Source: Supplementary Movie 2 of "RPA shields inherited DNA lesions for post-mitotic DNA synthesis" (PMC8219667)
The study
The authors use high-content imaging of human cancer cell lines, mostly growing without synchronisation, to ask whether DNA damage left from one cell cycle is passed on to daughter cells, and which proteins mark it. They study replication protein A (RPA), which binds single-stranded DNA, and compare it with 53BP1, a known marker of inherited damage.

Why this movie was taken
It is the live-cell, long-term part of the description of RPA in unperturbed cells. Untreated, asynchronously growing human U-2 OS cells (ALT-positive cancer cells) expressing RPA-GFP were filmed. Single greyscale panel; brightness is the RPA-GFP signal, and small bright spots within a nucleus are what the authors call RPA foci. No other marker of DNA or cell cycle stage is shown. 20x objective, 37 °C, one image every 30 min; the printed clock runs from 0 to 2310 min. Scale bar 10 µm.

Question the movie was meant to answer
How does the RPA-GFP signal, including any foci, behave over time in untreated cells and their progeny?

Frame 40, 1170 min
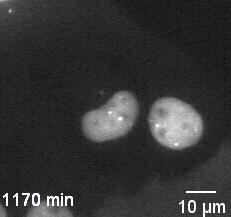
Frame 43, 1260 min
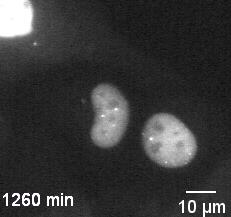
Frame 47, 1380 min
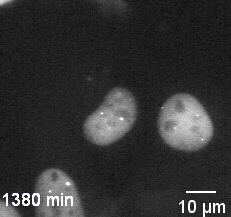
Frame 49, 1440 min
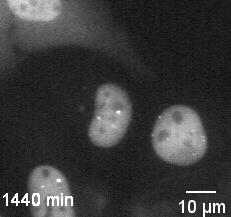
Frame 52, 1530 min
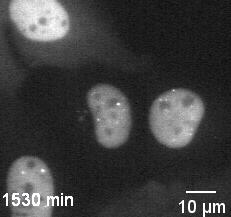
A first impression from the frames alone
The sister swaps one strong perinucleolar focus for many small foci, mostly at the nuclear margin. Frames: the strong focus between two probable nucleoli is bright at 1290 min and gone by 1320. From 1320 to 1530 min, small spots line the nuclear margin, including a row on one side at 1440-1500. Several turn with the nucleus, so they are not all noise. The cell enters mitosis by 1680 min. Established: in other systems stalled forks, difficult repeats and stressed telomeres can move to the nuclear periphery. Inference: late S/G2 ssDNA may gather or be handled at the periphery, perhaps as the interior site is dispersed or resolved. The middle daughter shows no such switch.

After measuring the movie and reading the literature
A bright RPA spot dims; no rim switch
In one untreated cancer cell, two bright spots of a protein that binds single-stranded DNA dim about six to seven hours before division, but the faint spots seen afterwards are not closer to the nuclear edge than chance, and three other dividing cells show no such switch.

The rim switch fails its main test, and two tests it needs cannot be run: there is no z-stack and no lamina, telomere or DNA marker.

RPA coats single-stranded DNA, so a bright RPA-GFP spot marks a site where such DNA persists. The first reader saw the sister cell, about six hours before division, replace one strong inner spot with many small ones at the rim.

In this one nucleus the dimming is real. With the nucleus registered on its nucleoli, the strong focus is 45-53% of nuclear level in all nine frames from 1050 to 1290 min and 18% at 1320 min, within noise. By eye it had been bright for about nine hours. But it is not cleanly gone: its site reads 35% again at 1500 min. It also lay only about 2 um from the outline, and a second bright focus, truly marginal, dimmed in the preceding hour and did not return.

The shift to the rim is not supported. In the outermost band lie 10 of 58 detected spots before the event and 13 of 63 after, 17% and 21%, where area alone predicts 27-28%. Synthetic faint spots were found more often there than in the centre (84% against 66%). These are repeat views of a few spots in one nucleus, so a small enrichment remains possible. One rim spot does brighten as the main focus dims, and the frame at 1530 min leans marginal.

None of three other cells followed to mitosis shows the switch. The middle daughter keeps bright internal foci, and a lower-left cell keeps two until it rounds up. In Supplementary Movie 1 the mother loses its marginal focus about four hours before mitosis and keeps internal ones.

The cause of the dimming is untested. Bleaching and whole-field defocus are unlikely, since total GFP and the neighbour's focus hold. Movement of these sites out of the focal plane is a serious rival: the nucleus spreads, its edge is softest from 1350 to 1470 min, and the focus partly returns as the edge sharpens. I give loss of RPA about 50% and focal plane about 38%. That these are telomeres is inference; the paper shows it for many G1 foci in fixed cells.

The paper's figure of this movie follows the other daughter and skips from 720 to 1890 min; its Methods state no z-stack. The nearest opened work shows stressed telomeres moving to the periphery in POT1-mutant human cells. Nothing new is established here. Confocal stacks with lamin and telomere markers in many cells would settle it.

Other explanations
1. A and B move out of the focal plane as the nucleus spreads or tilts: about 38%. For: area 2164 to 2525 px over frames 43-49, softer edges in 46-50, A's partial return and brighter rim spots when the edge sharpens at 51, unchanged wide-aperture signal at 44-45. Against: no edge change at the 44-45 step; nucleoli remain registered; B never returns. No z-stack, so not testable.
2. True relocation of ssDNA sites to the lamina or pores: about 4%. For: D brightens at the rim. Against: 13/63 outer spots against 27% expected; marginal B was lost; 0 of 3 other cells. Lamina contact untested.
3. A moved to D: about 3%. Against: at frame 44 A (49%) and a faint spot at D (15%, near noise) are both seen, about 8.5 px apart, and A's site reads 35% while D reads 43% at frame 51.
4. Late-S replication of peripheral heterochromatin: about 3%; untested, no PCNA.
5. Noise for all of it: about 2%. Rejected for A, B and D; possible for most 12-18% spots.

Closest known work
- Nearest opened: PMC7706707. Same idea: stressed telomeres move to the nuclear periphery in human cells. Differs: POT1-mutant RPE-1 cells, F-actin and ATR, telomeres located in 3D; it notes that FokI telomere breaks in U2OS clustered without apparent move to the periphery.
- PMC8219667 (source, opened): same movie, persistence of an RPA focus in the other daughter.
- PMC9258583 (opened): fission yeast mcm4-dg, small central RPA foci merge into one large peripheral focus; the opposite change in number, severe stress.
- PMC11325199, PMC10684888, PMC7648084, PMC12435773, PMC5113167: seen in search, not opened.
What is left as new: nothing established. A dimming RPA focus in one cell is ordinary, and the rim switch is not supported. Six searches found no report of the claimed switch in untreated human cells, but that is no evidence that it occurs.

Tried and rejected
- First spot count with a half-level mask cut off rim spots; replaced by a looser mask with depth-matched background.
- Bleaching: rejected (integrated GFP flat). Whole-field defocus at the 44-45 step: rejected by the neighbour's focus. Local focus change: NOT rejected.
- Missed rim spots: rejected by synthetic spots.
- Wide-aperture test of blur against loss: inconclusive, because the nucleolar background shifts with registration.
- My first version called A's loss solid and gave defocus 15%; the 35% reading at frame 51 made me narrow this.
- Limits: movie 1 centres placed by hand, frame 13 mask too large; lower-left cell judged by eye; A before frame 36 mostly by eye; tests within one nucleus are not independent.

